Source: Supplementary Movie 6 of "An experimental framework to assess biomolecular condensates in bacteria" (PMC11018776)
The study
The authors build a set of live-cell tests in Escherichia coli to judge what kind of material a fluorescent protein focus is made of, comparing a protein of interest, McdB (from a cyanobacterium), with control proteins.

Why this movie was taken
It belongs to the tests of focus reversibility. E. coli MG1665 (strain name as given) carry plasmids for mCherry fusions. Expression was induced with 1 mM IPTG for 2 h, then the inducer was washed out and cells were put on agarose pads with glucose, which represses further expression, and left to grow. Four rows, one fusion each, labelled: cI_Agg (control known to form insoluble aggregates), McdB, PopTag_SL (condensate control, short linker) and PopTag_LL (condensate control, long linker). Columns: phase contrast (gray), mCherry fusion (shown green), merge (phase in blue, mCherry in green). Wide-field imaging every 15 min for 15 h; the printed clock reads hours:minutes. Scale bar stated as 2 µm.

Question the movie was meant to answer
After the inducer is removed, what happens to the foci of each protein over time as cells grow and divide, and do the four proteins differ?

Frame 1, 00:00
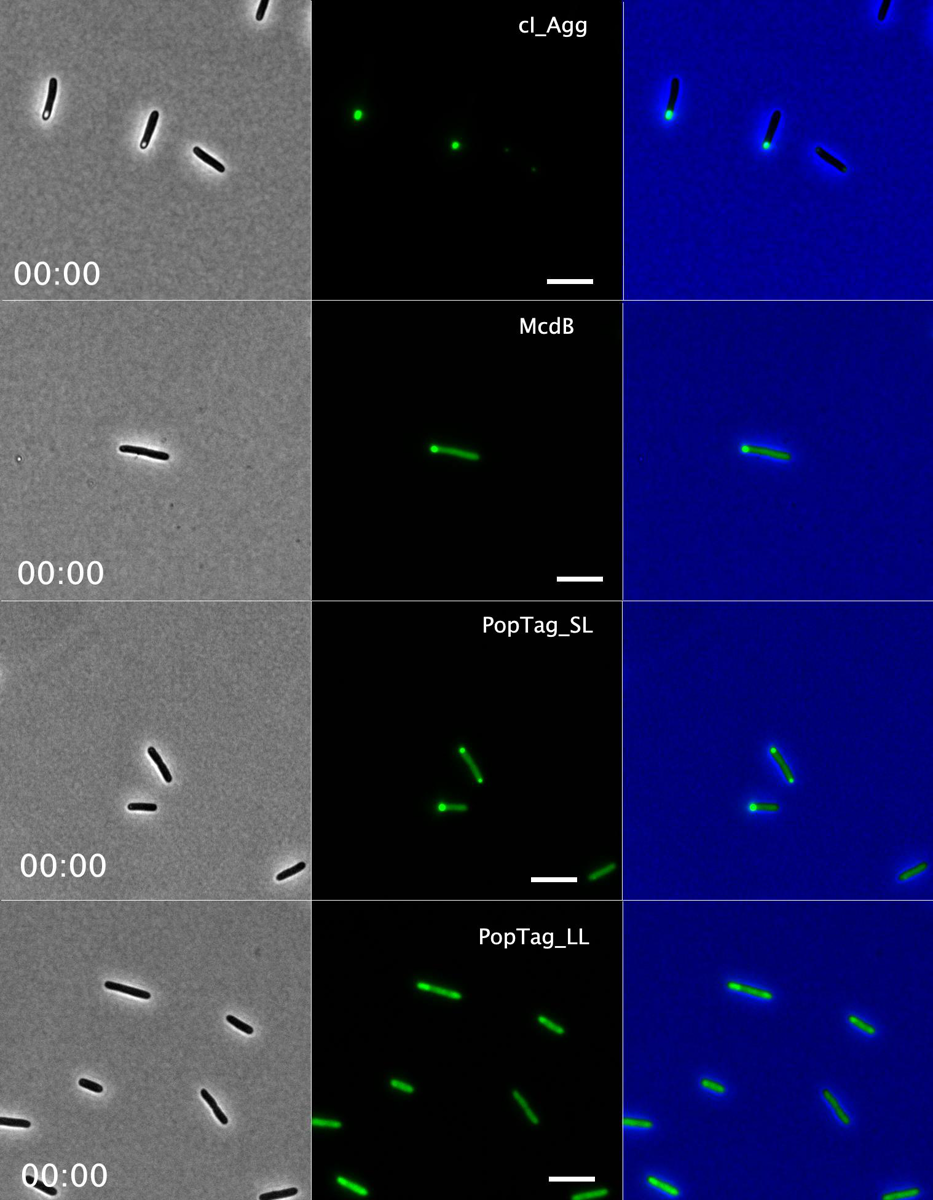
Each E. coli rod divides a fixed stock of mCherry fusion between its cytoplasm and any focus. With inducer gone and glucose repressing the promoter, growth and division should dilute that stock. A focus that exchanges molecules with the cytoplasm should dissolve once the concentration falls below its saturation level, whereas an insoluble aggregate should persist and pass whole to one daughter. The experiment tests which happens.

At the start, cI_Agg has almost no detectable soluble pool beside its aggregates: two cells hold one intense polar focus each against a dark cytoplasm, and a third has only two faint spots near its ends. The bright foci coincide with refractile spots in phase contrast, indicating dense, inclusion-body-like material. McdB instead splits between one polar focus and a clearly fluorescent cytoplasm, as expected if dense and dilute phases coexist, though a still image cannot show exchange. PopTag_SL is similar, with foci at one or both poles over a cytoplasmic signal, while a cell at the field edge looks mostly diffuse. PopTag_LL shows only modest polar enrichment over its cytoplasm, so more of it is probably soluble. Each row seems displayed relative to its own brightest point, so amounts cannot be compared between fusions.

The polar positions probably reflect exclusion by the nucleoid, which is unlabelled here. The cells are still isolated, before any microcolony has formed.

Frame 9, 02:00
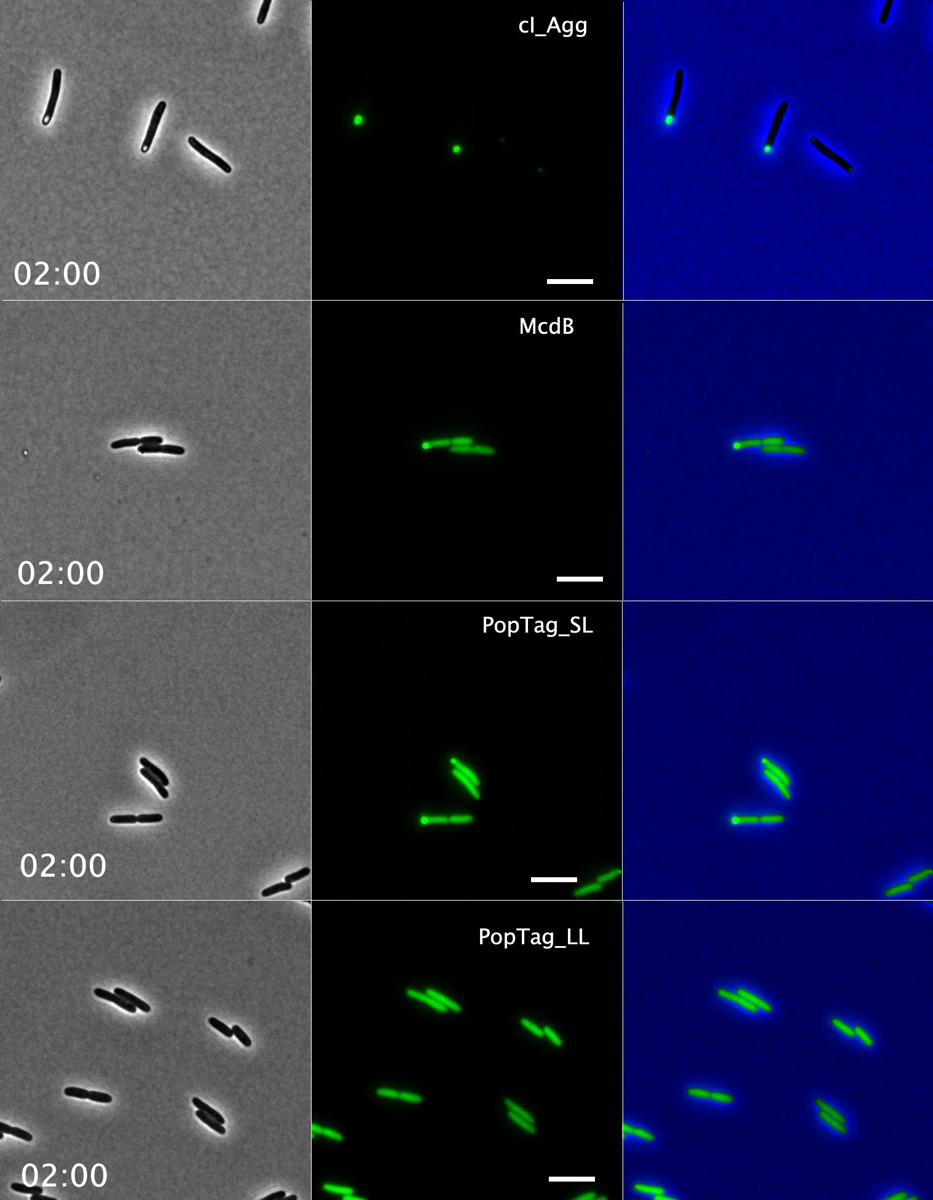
The fusions now begin to separate by reversibility. PopTag_LL loses its modest polar enrichment and fills its dividing cells almost evenly, consistent with material that readily redissolves. PopTag_SL holds on longer: the two-focus cell had divided by 00:45, each daughter keeping one old-pole focus, and both foci are still present at 02:00, although they stand out less from the cytoplasm and one is faint. The neighbouring cell still holds its focus as it divides. McdB's focus stays at the old pole of one daughter, while its sister is diffuse.

McdB gives the first hint of release. The cytoplasm of its two daughters is almost equally bright at 01:30, but by 02:00 the focus-bearing side is about a fifth brighter, as if its focus were feeding protein into it. Cytoplasmic signal also rises in every row with soluble protein, even in the focus-free PopTag_SL cell. Because the display appears rescaled to the brightest point of each frame, that general rise does not show new synthesis or mCherry maturation.

cI_Agg foci remain compact over a dark cytoplasm, with no sign of release. All three cells lengthen about 1.4-fold without dividing, while the other strains roughly double, perhaps because of aggregate burden; with so little growth, persistence is not yet a strong test.

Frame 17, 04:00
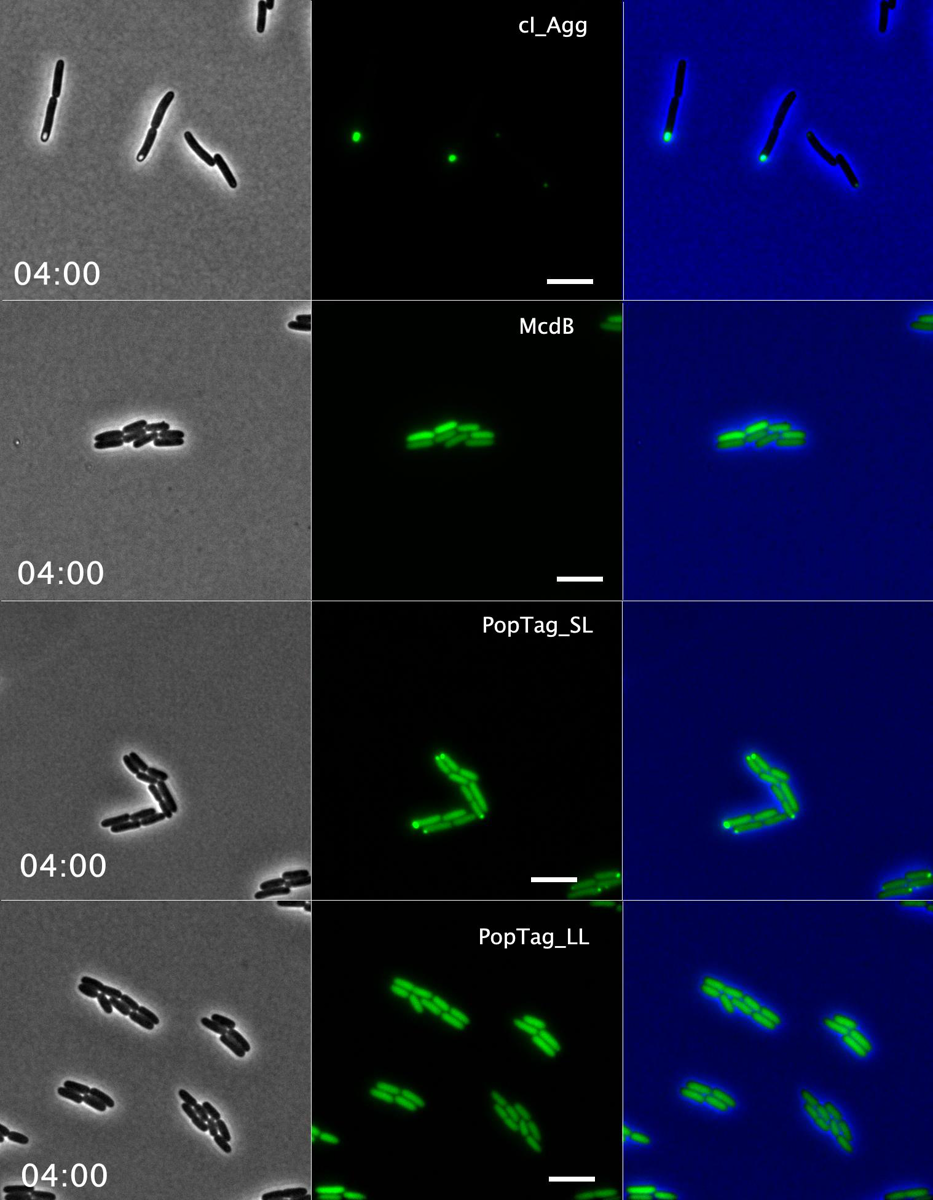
McdB and PopTag_SL now part ways. McdB's last focus dissolves between 02:15 and 02:45. Over the same half hour the cytoplasm of the cell carrying it becomes about 1.6 times as bright as that of its focus-free cousins. That is a comparison within single frames, so a display change would not produce it, and the focus probably empties into its own cell. The two daughters of that cell remain the brightest, about twice as bright as their dimmest cousins, as the diffuse microcolony reaches eight or nine cells. Growth diluting McdB below saturation fits this, though exchange was not measured.

PopTag_SL keeps all three original old-pole foci through division, and from about 03:00 small polar foci emerge in other cells, including the previously diffuse lineage at the field edge. This fusion can apparently condense anew, or tiny foci stand out as the cytoplasm dims. Residual synthesis or a lower saturation threshold are possible causes. PopTag_LL remains diffuse through further divisions.

cI_Agg cells finally constrict, the first by 03:00, and one founder has separated into two by 03:45. Each bright aggregate stays compact at its old pole, leaving the distal half dark, while the third cell's two faint foci segregate to opposite daughters. That one-sided inheritance, without visible release, strengthens the case for insolubility.

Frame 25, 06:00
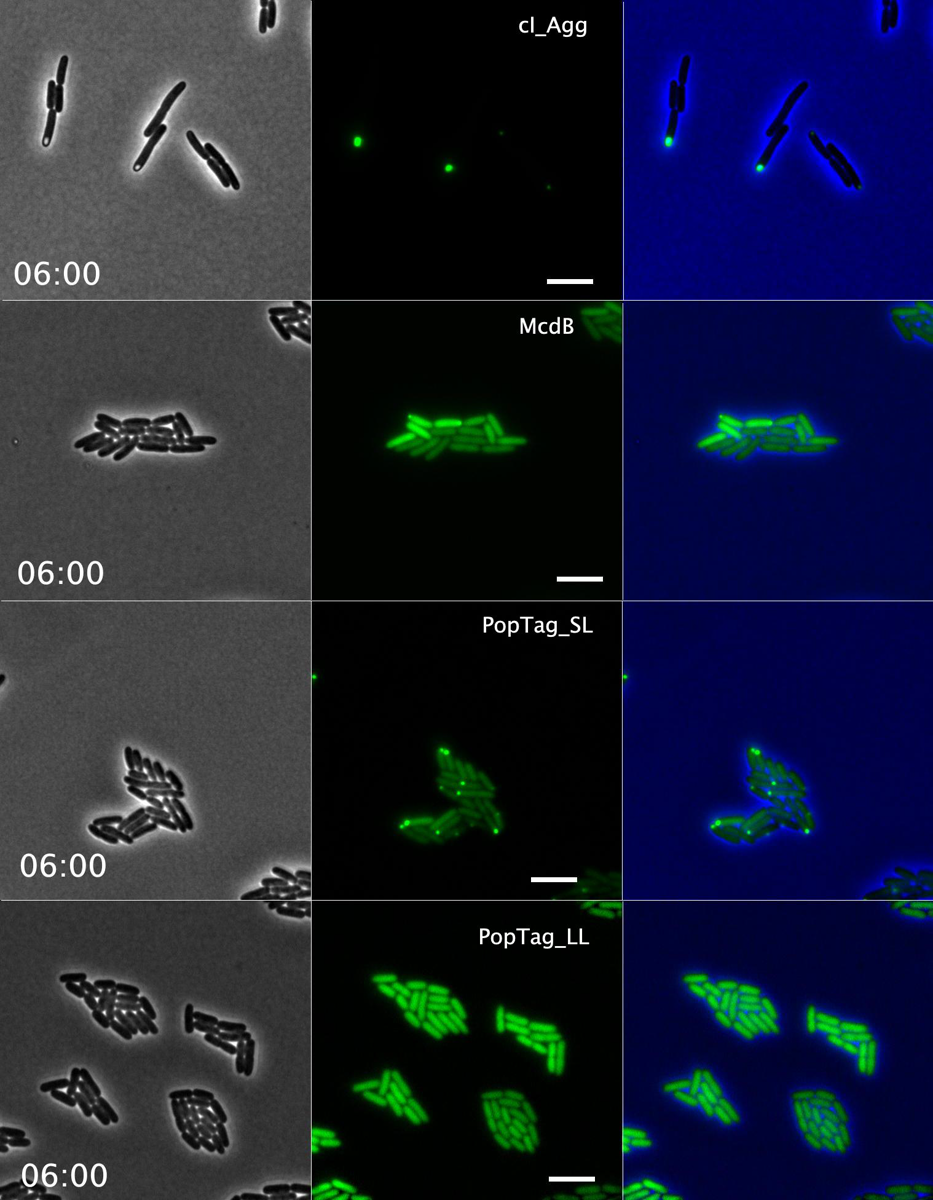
PopTag_SL now divides more sharply into foci and dilute cytoplasm. As its microcolony grows, cytoplasmic signal falls steadily relative to the foci, which rise from about five to about a dozen at old poles and inside the colony. A simple two-phase condensate would hold its dilute phase near saturation while foci shrank, so a falling saturation threshold, perhaps from changing physiology, or less reversible foci are possible. The largest old-pole focus does shrink, and the cell carrying it keeps the brightest cytoplasm nearby, so some release remains plausible.

McdB is mostly diffuse but condenses weakly again. A small punctum sits at the pole of one bright cell from about 05:00, and by 06:00 a second marks the pole of another. Both cells descend from the one whose focus dissolved, so this lineage may still sit near the saturation level. PopTag_LL stays diffuse. Its separate colonies brighten and dim together by up to about 10% between frames, which points to display scaling, so brightness over time neither proves nor excludes dilution.

cI_Agg daughters separate and slide past one another, with up to about four cells per lineage. Each bright aggregate stays whole in one old-pole cell, while its relatives remain dark.

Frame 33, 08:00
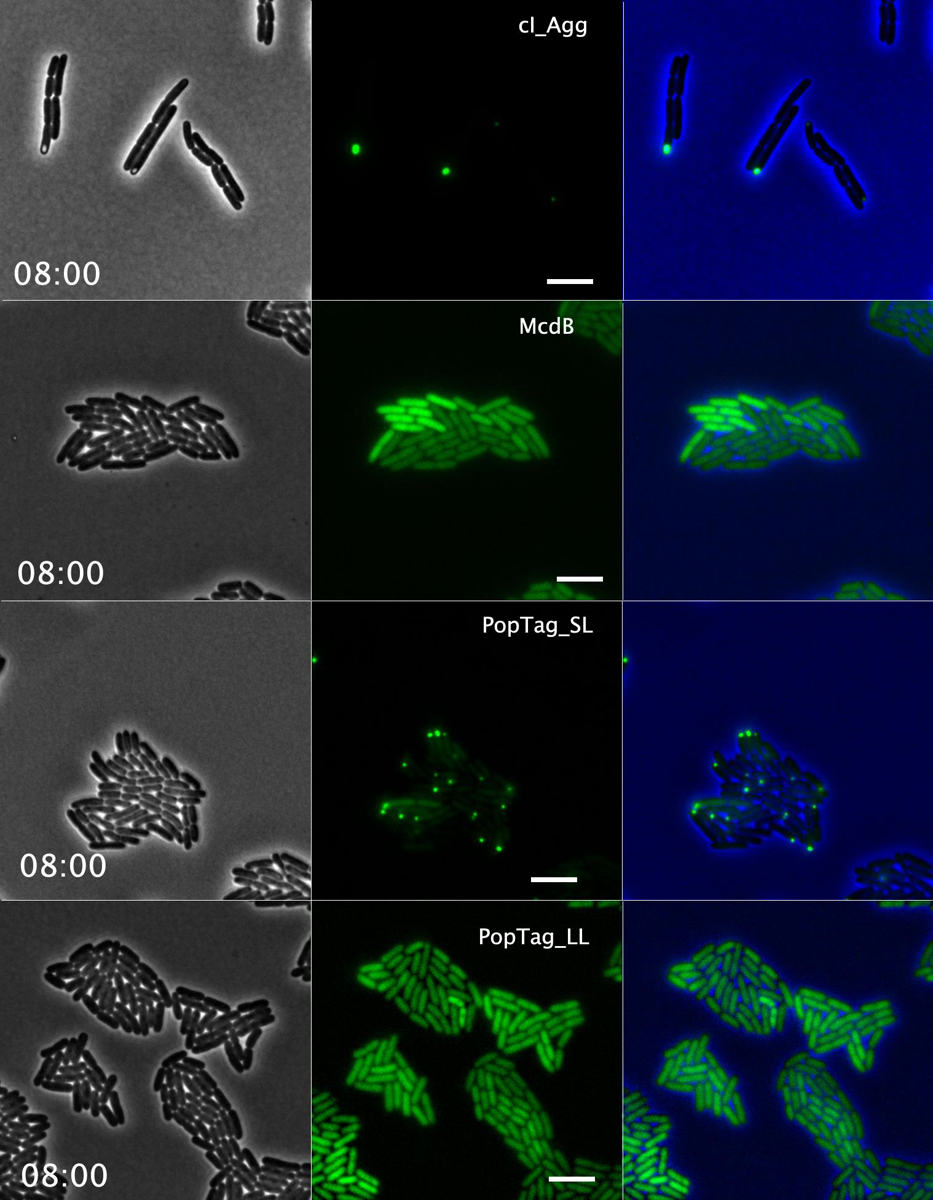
PopTag_SL continues to separate rather than dissolve. As its microcolony fills in, the cytoplasm fades almost to background in most cells, while compact foci rise from about a dozen to about seventeen and appear in cells inside the colony as well as at exposed old poles. Pure dilution should not create foci, so a falling saturation threshold or slow coalescence of remaining protein is likely, although a dimmer cytoplasm could also unmask small older foci. One lineage, beside the large old-pole focus, keeps a brighter cytoplasm, so partitioning varies between relatives.

McdB's first puncta fade by about 06:45, and others flicker on between 07:00 and 07:45, mostly in the bright lineage, with none clear at 08:00. Such brief foci fit protein hovering near its saturation level. The bright lineage now forms a block of related cells, two to three times as bright as most relatives, and descends from the cell whose focus dissolved. Growth dilutes bright and dim relatives alike, so an inherited excess could persist as a ratio; heritable differences in expression, perhaps from plasmid copy number, could also contribute. PopTag_LL remains diffuse, and from about 07:30 two adjacent cells begin to outshine their neighbours.

cI_Agg lineages grow slowly, their aggregates still whole at the old poles.

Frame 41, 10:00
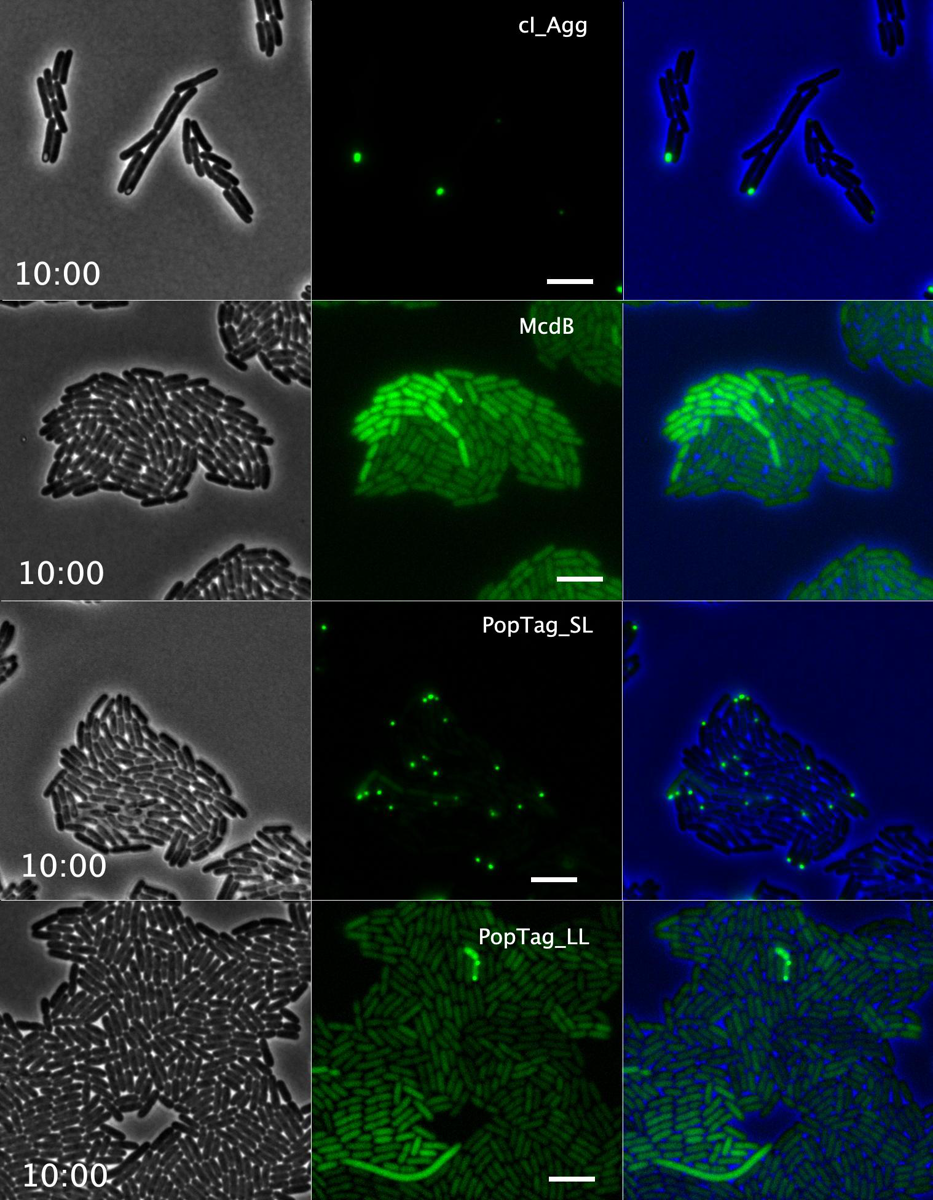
PopTag_LL is now diluting visibly. Its microcolonies grow and merge into a near-continuous sheet, and most cells dim relative to the brightest ones while staying diffuse. A few cells escape: an adjacent pair that does not divide rises from about 1.5 to more than four times the brightness of its neighbours, and by 09:45 one of the two gathers foci at its ends, suggesting condensation. The neighbours fade about 2.4-fold against the pair in these two hours, close to what their growth would dilute, so growth arrest with retention of old protein may explain much of the contrast. An undivided filament also stays bright but diffuse. Uneven expression remains possible.

McdB condenses again in one cell of its bright lineage: a spot shows from about 08:30 and is a compact polar focus by 09:45, still present at 10:00. Most cells remain diffuse. Repeated appearance where McdB is most abundant fits a concentration threshold, although molecular exchange is not measured.

PopTag_SL foci level off just above twenty while the colony keeps expanding, so most new cells inherit none. With the cytoplasm nearly empty, existing foci are probably being passed on rather than newly formed.

cI_Agg aggregates remain whole at old poles as their lineages slowly divide and splay apart.

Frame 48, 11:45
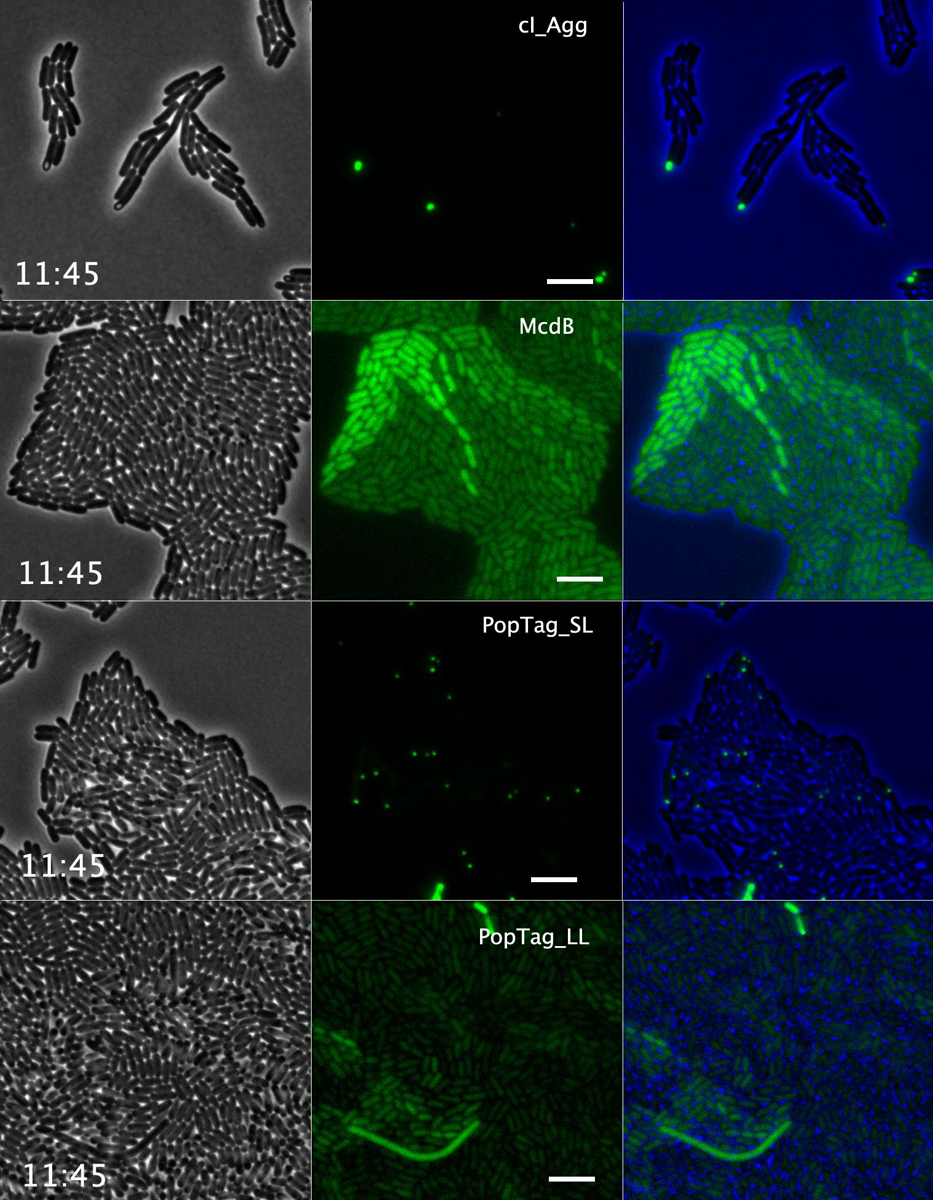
PopTag_LL cells keep diluting their diffuse protein as the sheet closes its last gap and begins to crowd into overlapping layers. The bright exceptions look like slow growers: the filament lengthens only slightly and never divides, and the intense pair gains no obvious new cells before being pushed toward the field edge. That favours retention through poor dilution, though higher expression remains possible. The filament stays diffuse while bright, so PopTag_LL can apparently remain soluble well above its neighbours' level.

McdB's bright lineage keeps dividing yet stays more than twice as bright as its relatives. Cells that grow at similar rates would preserve an inherited excess as a ratio, so this does not separate old stock from a heritable expression difference. Its polar punctum persists for over an hour, weakens, and is only faint by 11:45; most cells remain diffuse.

PopTag_SL foci persist at roughly the same number. They dim together at about 11:00, just as a very bright neighbour enters the field, so display rescaling probably accounts for most of the drop.

cI_Agg aggregates remain compact at old poles while their lineages slowly expand.

